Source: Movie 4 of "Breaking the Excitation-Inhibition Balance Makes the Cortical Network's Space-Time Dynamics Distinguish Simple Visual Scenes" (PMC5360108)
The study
The authors stain the exposed left visual cortex of anaesthetised, paralysed adult female ferrets with a voltage-sensitive dye (RH1838 or RH1691) and record population membrane potential over areas 17, 18, 19 and 21 while simple scenes are shown on a screen.

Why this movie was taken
It maps, in one animal, the response to a bright 1° × 2° bar that appears at the centre of the field of view at time 0 and moves down at 25.4°/s for 413 ms. The hexagon is the 464-channel photodiode array (1.6 kHz sampling; averaged trials, temporally smoothed). Colour is the time derivative of the dye signal (scale × 10⁻⁶): green, yellow, beige and red are significant increases (net excitation); blue to black are significant decreases (net inhibition); light blue is not significant. Magenta lines are cytoarchitectural borders between the numbered areas. Yellow t is time in ms from stimulus onset, about -99.5 to 662. No spatial scale bar; about 12 mm² of cortex was exposed.

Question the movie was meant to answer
Where and when do significant net excitation and net inhibition occur across the four areas, and how does each change over space and time?

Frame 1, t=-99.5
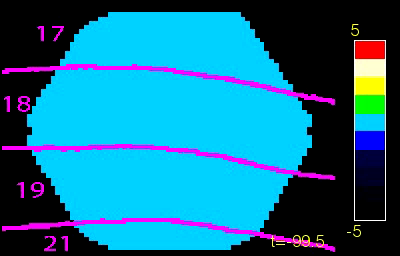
The dye sits in neuronal membranes, mostly dendrites and axons of the upper layers, so each photodiode sums the membrane potential of many neurons. Its time derivative tells which way that population is heading: a rise means excitatory synaptic currents and spiking outweigh inhibition. A fall means inhibition or loss of excitatory drive prevails, and the derivative alone cannot separate the two.

Areas 17, 18, 19 and 21 lie side by side, each holding its own map of the visual field. In ferrets, other mapping work places the vertical meridian along the 17/18 border and again along the 19/21 border, so a bar at the centre of view should drive cortex near both. Retinal input arrives through the thalamus, then spreads through local, horizontal and feedforward and feedback connections between areas. The experiment asks how these circuits balance excitation and inhibition as the bar appears, moves and disappears.

About 100 ms before the bar, the populations are at baseline, with no significant net excitation or inhibition in any of the four areas. That does not mean the neurons are silent: ongoing activity under anaesthesia is not locked to the stimulus, so trial averaging and the significance threshold would largely remove it.

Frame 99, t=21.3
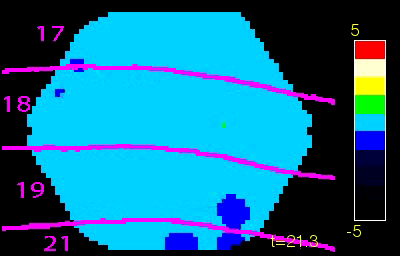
The populations stay at baseline through bar onset, and by 21 ms a few depart from it, mostly toward net inhibition. The first fall starts in area 21 at about 4 ms. By 21 ms the membrane potential is falling significantly in two neighbouring parts of area 21 and in area 19 next to the 19/21 border. Two much smaller falls lie near the edge of the recorded cortex, one at the 17/18 border and one in area 18. Only a speck in area 18 shows a significant rise.

All decreases are in the weakest class. A fall at 4 ms comes before any retinal signal could reach cortex: in ferret areas 17 and 18, population firing to a flashed square peaks about 42 ms after onset (PMC2441438). The area 21 start is therefore leftover ongoing fluctuation or smoothing that spreads later signals backward in time. The sites that join near 20 ms could include fast interneurons recruited by the sudden bar, but inhibition leading in areas 19 and 21 would be surprising. The main response is at most just starting; whether these sites persist or turn to excitation will help decide.

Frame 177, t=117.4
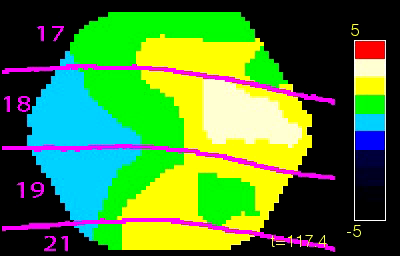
Retinal drive has now reached cortex, and net excitation has built up and spread through all four areas. The area 18 speck seeds this response: by about 29 ms it is a patch inside area 18, rather than on the 17/18 border. Excitation reaches area 17 by about 46 ms and the edge of area 19 by 53 ms. A second focus appears across the 19/21 border near 60 ms, and excitation bridges the two foci soon after. Both rise most steeply near 100 ms.

Thalamic input probably starts the response, while horizontal axons and connections between areas recruit the surroundings. The early net inhibition in area 21 shrinks from about 30 ms. The area 19 patch grows to about 46 ms and is gone by 68 ms, so it may be partly a real response, though its source is unclear. Small falls also come and go at the far edge, around the 17/18 and 18/19 borders. That part of area 19 depolarises late and stays weakest. By 117 ms the steepest rise in area 18 has eased: neurons there are still depolarising, only more slowly. The far side of areas 18 and 19 has no significant change.

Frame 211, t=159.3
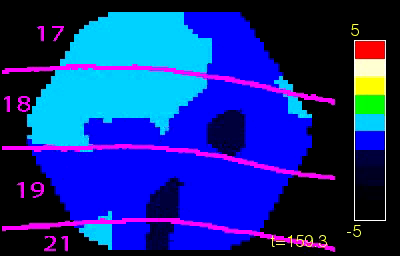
The populations pass from net excitation to net inhibition within about 40 ms, although the bar is still on screen and moving down. Depolarisation slows first in areas 19 and 21, then in most of area 18, and lasts longest along the 17/18 border, where a remnant survives until about 152 ms. As the derivative crosses zero, membrane potential is near its peak. From about 147 ms it falls in spots in area 18 and area 19, and these declines widen quickly across area 19, much of areas 18 and 21, and one flank of area 17.

By 159 ms the fall is steepest within the former area 18 focus and across the 19/21 border, the two sites of strong excitation. Probably the excitation recruited local interneurons, while the onset drive waned as the bar left its starting position. Far area 19 also falls despite no significant rise at 117 ms, hinting at inhibition spreading through lateral or interarea connections rather than simple decay. The late 17/18 excitation shifts toward the far flank, the lateral side. In other ferret recordings a downward bar moves the response medially (PMC3691547), so this remnant is probably lateral or feedback spread rather than the bar's own track.

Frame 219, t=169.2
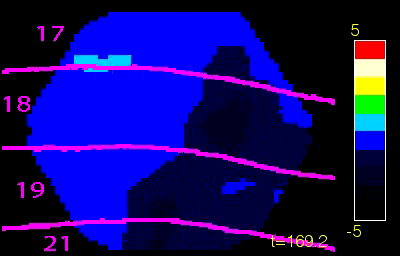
Net inhibition takes over almost the whole exposed cortex within 10 ms, deepening most where excitation had been strongest. The steeply falling populations in area 18 and across the 19/21 border expand and join over the 18/19 border by about 164 ms. They then fill most of one half of areas 18, 19 and 21, reaching area 17 by 169 ms. The area 18 core steepens further from about 167 ms. Only a strip along the 17/18 border, away from that core, has no significant change; this region also kept its excitation longest.

Strongly excited populations probably recruited the most local inhibition and had the most depolarisation to lose. Horizontal and interarea axons could carry inhibition outward, but a synchronous, graded decline crossing threshold at different times would also look like spread. The bar is now about 4° below its start, yet no net excitation tracks it: its drive is outweighed here or falls outside the recorded cortex.

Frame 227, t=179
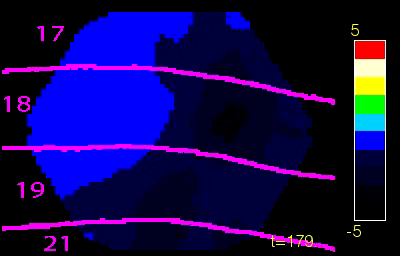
Net inhibition now covers all of the exposed cortex and is still accelerating. The populations along the 17/18 border that had held out begin to hyperpolarise by about 172 ms. The area 18 core reaches a still steeper class near 177 ms and widens by 179 ms, while the steep fall around it extends across the border into area 17. The 19/21 focus also enlarges, reaching farther into area 19. The far half of area 18 still falls only weakly, although only its outermost part, about a quarter of recorded area 18, showed no significant rise at 117 ms.

Both centres stay in place while graded zones widen around them. This favours a decline scaled to the earlier excitation over a travelling wave, though lateral axons could still add to it. Simple passive decay after an abrupt loss of drive should be steepest at first and then slow. The continued steepening instead suggests growing inhibition, probably from recruited interneurons, or progressive loss of thalamic and recurrent excitation; temporal smoothing could exaggerate the gradual build-up.

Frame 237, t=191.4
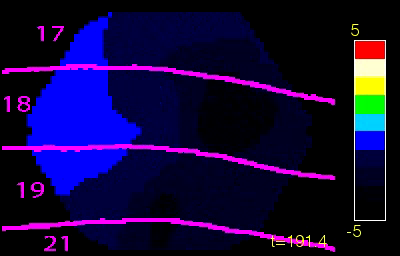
Net inhibition keeps accelerating in all four areas. The steepest-falling core in area 18 widens throughout, about fourfold since 179 ms, and comes to span nearly the whole width between the area's two borders. A second centre reaches the same class across the 19/21 border, first as specks near 181 ms and clearly by 186 ms. The steep fall around the area 18 core also spreads farther into area 17.

Populations falling only weakly retreat toward the far side of areas 17, 18 and 19, fastest before about 186 ms and more slowly afterwards. A tongue of area 18 beside the 18/19 border lags. Some tissue with no significant rise at 117 ms therefore now falls faster too, so scaling to earlier excitation is not the whole story. Horizontal and interarea axons may recruit inhibition there, or shared recurrent drive may be collapsing. The fall thus nears a limit in extent but not yet in steepness: the two centres have not reached their fastest decline, and membrane potential is still well above its lowest value.

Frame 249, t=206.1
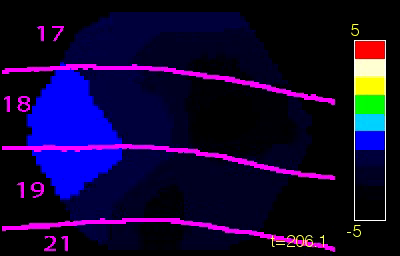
Net inhibition strengthens further, most quickly up to about 201 ms and only slightly after that. The steepest-falling core in area 18 widens toward the near edge of the recorded cortex and, from about 196 ms, crosses into area 17, where it is still enlarging at 206 ms. The weakly falling flank of area 17 shrinks steadily and is gone by 206 ms, and the intermediate zone lengthens along the 17/18 border.

The 19/21 centre widens until about 200 ms, pauses, and gains a little more by 206 ms, so its fall, like that of the area 18 core, is near maximal rate. Far areas 18 and 19 keep falling weakly, with little change after 199 ms. Area 17 and its border with 18 kept their excitation longest, so their late steepening probably reflects a delayed version of the same decline. Feedback or horizontal axons from area 18 could also recruit inhibition in area 17; the derivative cannot separate this from lost drive.

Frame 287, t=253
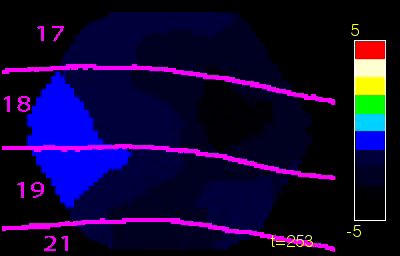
Net inhibition passes its steepest phase across most of the cortex, although membrane potential is still falling in all four areas. The 19/21 centre eases first, shrinking from about 214 ms; it leaves area 19 by about 246 ms and area 21 by 253 ms. The steepest core holds in areas 17 and 18 until roughly 221 ms, then contracts. It withdraws almost entirely from area 17, leaving an area 18 remnant at 253 ms. The near part of area 19 slows from about 241 ms.

Slowing is expected as potentials approach resting level, where driving forces shrink and recruited interneurons lose their own excitation. Weak drive from the moving bar, now about 6° below its start, could also offset the fall, but no net excitation shows it. Area 17 joined the core last yet leaves before area 18, so a simple delay does not explain its course. Far area 18 instead falls slightly faster as its weakest zone shrinks, so the populations are not all declining in step.

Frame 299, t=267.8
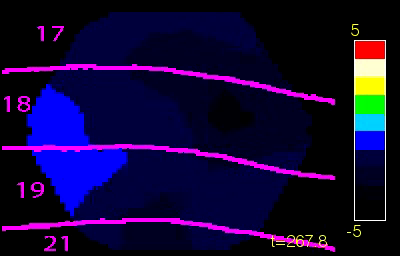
Net inhibition keeps winding down, most clearly in area 19, although membrane potential still falls significantly in all four areas. By about 265 ms most area 19 populations have dropped out of the intermediate class, leaving a faster-falling remnant around the 19/21 border. The steepest core in area 18 shrinks steadily to a small spot by 268 ms, within its original excitatory focus. Part of area 17 near the edge also slows, while an intermediate zone persists along the 17/18 border.

Areas 19 and 21 lost their excitation first and now ease first, so the 17/18 region keeps its later timing. Far area 18 still quickens slightly as its weakest zone shrinks, whereas that zone in area 19 hardly changes. Rates are therefore converging across the cortex, probably as recruited interneurons lose their drive and potentials near baseline. The bar, now about 7° below its start, still evokes no net excitation here.

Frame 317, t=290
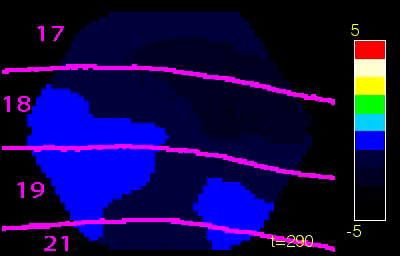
Net inhibition weakens further, and areas 19 and 21 again lead the recovery. Membrane potential still falls significantly everywhere, but the faster-falling remnant at the 19/21 border is gone by about 275 ms. The weakest class then grows from two places: from far areas 18 and 19, widening along the 18/19 border and reaching area 21, and from a new site at the near edge of the 19/21 border, which appears near 275 ms and enlarges quickly into area 19 after 280 ms. The steepest area 18 core disappears by about 280 ms, while the intermediate decline persists in near area 18 and across into area 17.

Far area 18 has now reversed its slight quickening, so the convergence I described was brief. Separate starting points favour local populations slowing at their own times, rather than one recovery wave. Probably inhibitory currents are waning and potentials nearing baseline; weak excitation, from the moving bar or feedback, could also offset the fall, but none becomes net.

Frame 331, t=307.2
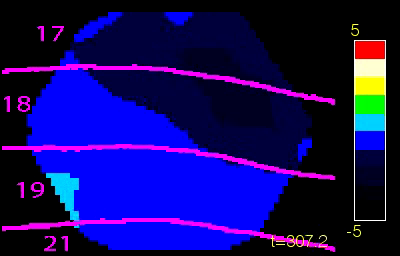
Net inhibition is now ending first in area 19: by about 300 ms, populations at its far edge no longer show a significant fall, and this patch reaches the 19/21 border by 307 ms. Far area 19 had no significant rise at 117 ms, so it probably had little depolarisation to lose. A derivative near zero means that excitation and inhibition balance there, not that inhibition is absent or that potential is back at baseline.

Elsewhere, the two weakly falling zones merge between 292 and 300 ms, leaving essentially all of areas 19 and 21 in the weakest class by 305 ms. Such rapid merging suits a shallow gradient crossing threshold better than axonal spread. In the near half, the weak zone stops close to the 18/19 border, hinting at area-specific timing, though far area 18 slows alongside area 19. The faster decline shrinks to near area 18 and adjoining area 17, where recruited inhibition or loss of drive lasts longest. Weak spots also appear at the edges of area 17.

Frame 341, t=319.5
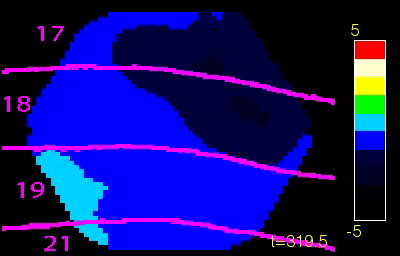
Net inhibition keeps ending from the margins inward. In far area 19, the balanced patch expands mostly after 310 ms, reaching the 18/19 border by about 319 ms and entering area 21. It crosses the 19/21 border with no pause, as expected if neighbouring populations on both sides share drive. None of them shows a significant rise, so excitation there has caught up with inhibition without exceeding it.

Area 17 now slows too. Its separate weak spots enlarge and largely join along the outer edge by 317 ms, while the far flank eases inward along the 17/18 border. The steepest remaining decline, which straddled that border, breaks into two small remnants, one in area 17 and one in area 18. Recruited inhibition is probably fading, or depolarisation running out, last around the original excitatory focus.

The weak zone's limit in area 18 barely moves beside the 18/19 border, but a weak strip at the near edge crosses it, weakening my hint of area-specific timing.

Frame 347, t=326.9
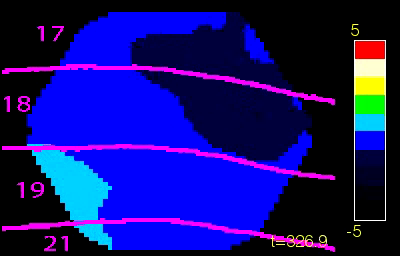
Net inhibition continues to fade, and its last strong centres now disappear. The steeper remnant in area 17 is gone by 322 ms, while the one in area 18 shrinks to a speck and vanishes by about 327 ms. Area 18 populations within the original excitatory focus therefore sustain the fastest decline longest, probably because they had most depolarisation to lose or the most persistent recruited inhibition.

The intermediate decline now centres on the 17/18 border and erodes from several sides. Its far flank retreats steadily, its limit in area 18 starts to pull away from the 18/19 border, and a weak patch opens at the near edge of area 17, mostly after 324 ms. Shrinkage from separate edges again suits local slowing along a shallow gradient better than one travelling recovery wave.

In contrast, the balanced patch in area 19 hardly grows, only just touching area 18, so excitation and inhibition have not yet equalised more widely. No population shows a significant rise.

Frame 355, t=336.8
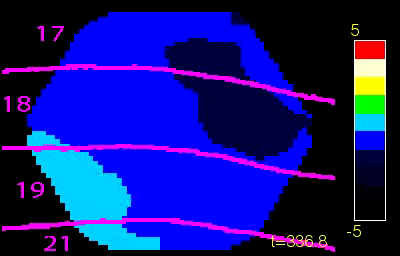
Net inhibition is winding down faster in area 17 than in area 18, while the balance of excitation and inhibition spreads again in areas 19 and 21. In area 17, populations at the near edge and along the outer border slow together. By about 334 ms their weak zones join, cutting a small corner remnant off from the main intermediate decline. The far flank keeps retreating along the 17/18 border, but beside the 18/19 border the limit in area 18 barely moves. The longest-lasting decline is thus contracting onto the original area 18 focus, probably where recruited inhibition or leftover depolarisation is greatest.

The balanced patch's pause ends mainly after 332 ms, when it widens through area 19 and farther into area 18. A separate site at the outer edge of area 21 appears near 329 ms and joins it by 334 ms, again favouring local populations reaching balance at their own times over a single front. The bar, about 8.5° below its start, still drives no significant rise.

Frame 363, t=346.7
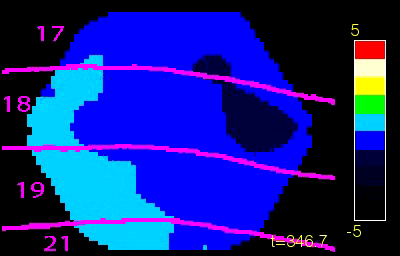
Excitation and inhibition now come into balance across the far flank of all four areas, as net inhibition keeps contracting toward the original area 18 focus. Far area 18 changes fastest: the balanced zone pushes in from area 19 mainly after 339 ms, while a separate speck appears near the 17/18 border at about 342 ms. The two join by 344 ms, and balance reaches a little of area 17 by 347 ms. Most of this flank fell only weakly earlier, so it probably had little depolarisation or recruited inhibition to clear. The separate start and rapid merging again suit a shallow gradient crossing threshold, though horizontal axons could help synchronise neighbours.

Balance also widens through area 21 and along its border with area 19. The faster decline in area 17 loses its corner remnant by 342 ms and shrinks to a small cap, joined by a narrowing neck to area 18, where the larger remnant persists. No population shows a significant rise, so inhibition is being matched, not overtaken.

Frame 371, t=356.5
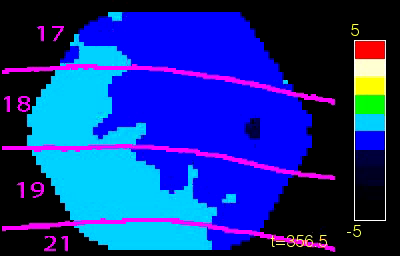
Net inhibition loses its last strong foothold in area 17 and nearly so in area 18, while excitation and inhibition come into balance across more of all four areas. The small area 17 cap is gone by 349 ms. The area 18 remnant then withdraws from the 17/18 border and shrinks to a spot by 357 ms. The 17/18 border kept its excitation longest, yet area 18's interior sustains the faster decline longest, so late excitation alone does not set its duration. Local inhibition or remaining depolarisation probably matters more.

Balance crosses from area 19 into area 18 at a second place near 352 ms, leaving a tongue of area 18 still falling weakly between balanced populations. It also takes over most of area 21 by 354 ms, and grows in area 17 mainly after that. Isolated balanced spots in areas 17 and 19 again favour local threshold crossings over one travelling front. No population shows a significant rise, although the bar is still moving, now about 9° below its start.

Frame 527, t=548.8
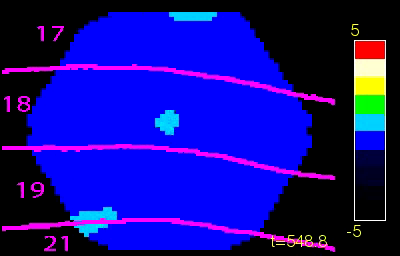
Net excitation returns to all four areas before net inhibition does. The first decline is almost gone by 379 ms. Populations then depolarise again, first in area 21 (about 386 ms), then areas 17 and 19 (396 ms), then area 18 (398 ms). The rises stay in the weakest class, cover about 62% of recorded cortex near 418 ms, and last longest in areas 19 and 21, to about 463 ms. Offset signals need roughly 30 ms to reach ferret cortex (PMC2441438), so the bar's disappearance at 413 ms cannot have started this wave. Nor does it track the bar: a downward bar moves the response medially (PMC3691547), toward the near edge, yet near area 18 and its original focus stay out. Starting in area 21 suggests feedback, since areas 19 and 21 project back to area 18 (PMC7574738); rebound from the preceding inhibition is also possible.

From about 467 ms, potential falls at the near edge of areas 17 and 18, and by 485 ms in patches along all four. The original focus joins only after 485 ms. The fall crosses the 17/18 and 19/21 borders by 517 ms, then most far tissue joins. By 549 ms it leaves balanced islands only within area 18, at the far 19/21 border and at the outer edge of area 17. This weak decline fits a response to offset, lost drive or recruited inhibition, starting on the lower-field side.

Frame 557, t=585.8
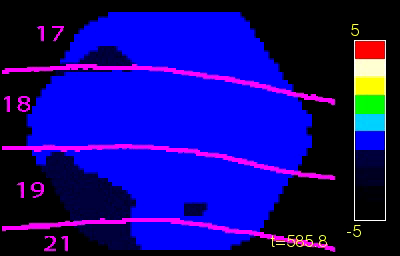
Net inhibition becomes universal and then deepens, but this time away from the original focus in area 18. The last balanced populations start falling by about 559 ms, leaving all four areas in the weakest class. By 573 ms, steeper declines appear separately in far area 19, area 21 and, as a speck, area 17 beside the 17/18 border. The area 19 site expands abruptly by 581 ms, then grows more slowly to the 18/19 border and merges with area 21 across their shared border. A small separate site also forms in area 19.

Far area 19 and the adjoining 19/21 border were among the last to fall yet now fall fastest. They had little of the first excitation but took part in the second, which held them there about 40 ms against 20 ms elsewhere. This late decline therefore follows the recent excitation better than the onset response: these populations may have had more depolarisation to lose, or recruited more inhibition. Offset signals through interarea or feedback axons could add to it. Direct loss of the bar is less likely, since the far flank is lateral and a downward bar moves the response medially (PMC3691547). Area 18, less widely excited in that second wave, stays weakest. The separate starts argue against one travelling wave.

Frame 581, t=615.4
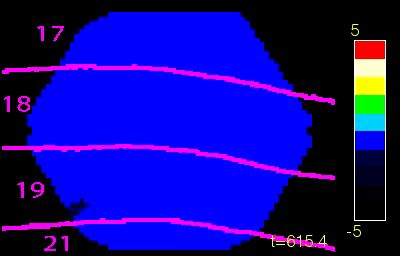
The late net inhibition passes its peak and weakens, though membrane potential still falls significantly in all four areas. The faster-falling populations gain a little ground until about 596 ms: those in far area 19 fill the flank up to the 18/19 border, and those in area 17 widen along the 17/18 border, just touching area 18. The small separate site in area 19 is already gone by then.

After about 600 ms the faster decline collapses quickly. Area 17 loses it by 610 ms. Area 19 gives it up first beside the 18/19 border, the part recruited last, then across the 19/21 border, leaving a speck at its far edge by 615 ms. Last in, first out fits a shallow graded decline sinking back through threshold better than a travelling wave. Areas 17 and 19 ease within about 10 ms of each other, so they may share an input, such as feedback or thalamic drive. Fading recruited inhibition, or potentials nearing baseline, probably explains the slowing; no net excitation opposes it.

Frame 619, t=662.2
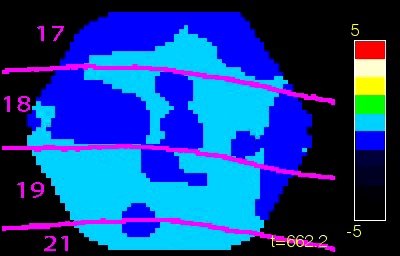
Net inhibition ends across most of areas 19 and 21 and about a third of areas 17 and 18, as excitation and inhibition come back into balance. The last faster fall, in far area 19, is gone by 618 ms. Balance first appears near 628 ms in the near half of area 18, and by 633–635 ms separately in far area 19 and around the 19/21 border. The area 19 and 21 sites widen abruptly by 645 ms and then change little, while balance keeps advancing in areas 17 and 18 until about 660 ms.

Far area 19 goes from the fastest fall to balance within about 20 ms, so its inhibition probably collapses or returning excitation offsets it. Recovery there stops close to the 18/19 border, while far area 18, which fell less steeply, mostly keeps falling. This strengthens the case for area-specific timing, perhaps through different interarea inputs, although balance crosses the 17/18 and 19/21 borders freely.

Outer area 17, much of area 18, the near edge of area 19 and a spot on the 19/21 border still fall weakly. No net excitation appears, so the recording ends before the whole cortex settles.

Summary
Dye in neuronal membranes reports population membrane potential; its derivative shows whether excitation or inhibition prevails. From baseline, areas 21 and 19 showed small decreases by 21 ms. Excitation grew in area 18 from about 24 ms, reached area 17 and the edge of area 19 by 53 ms, and formed a second focus across the 19/21 border from about 60 ms, both foci peaking near 100 ms. Thalamic drive, horizontal axons and interarea connections probably built this response.

From 147 ms, populations reversed while the bar still moved. Net inhibition covered all recorded cortex by 179 ms, was steepest in areas 17 and 18 around 206–221 ms, then eased. Balance appeared in far area 19 by 300 ms and spread; area 18's original focus kept its faster decline longest, to about 357 ms. Recruited interneurons and lost drive probably both contributed.

A second, weaker net excitation then ran from about 386 to 463 ms, from area 21 to areas 17 and 19 and then 18, covering about 62% of the cortex near 418 ms. A second, weaker net inhibition followed from 467 ms, covered all areas by about 559 ms, was deepest near 593 ms, and was partly over at 662 ms.

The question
Net excitation comes twice. The first wave begins in area 18 and then at the 19/21 border, is in all four areas by 117 ms but spares far areas 18 and 19, and ends last at the 17/18 border near 152 ms. The second, in the weakest class only, favours areas 19 and 21, includes far area 19, and spares near area 18 and its original focus. Net inhibition follows each wave and is broader and longer. The first is universal at 179 ms, deepest around the former foci, and retreats toward area 18. The second starts at the near edge, becomes universal, is deepest in far area 19 and area 21, and is patchy at 662 ms.

The movie answers this clearly for one animal. A falling potential may mean lost excitation rather than inhibition.

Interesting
First, area 21 fell significantly from about 4 ms and area 19 by 21 ms, before clear excitation. The first is too early for retinal input, so fluctuation or temporal smoothing must contribute; the area 19 patch, present to about 66 ms, might include fast inhibition. Confidence is low. Unsmoothed repeats, blank trials and intracellular recordings there would test it.

Second, the second excitation begins about 27 ms before the bar disappears, so it is not an offset response. It does not follow the bar's expected medial course, and the companion movie of an upward bar shows no such rise at 370–480 ms. Feedback from areas 21 and 19, or rebound from inhibition, may cause it. I am confident of the pattern, but have low confidence in the cause. Longer bar durations, retinotopic mapping and silencing areas 19 and 21 would test it.

Third, the late decline was deepest where the second excitation had lasted about twice as long as elsewhere, mainly far area 19 and area 21, and not at the onset focus. Inhibition may thus scale with the preceding excitation, although far areas 18 and 19 fell by 179 ms without any first rise, so spread beyond the driven foci is also likely. Confidence is moderate. Conductance recordings and local interneuron silencing would separate inhibition from lost drive.

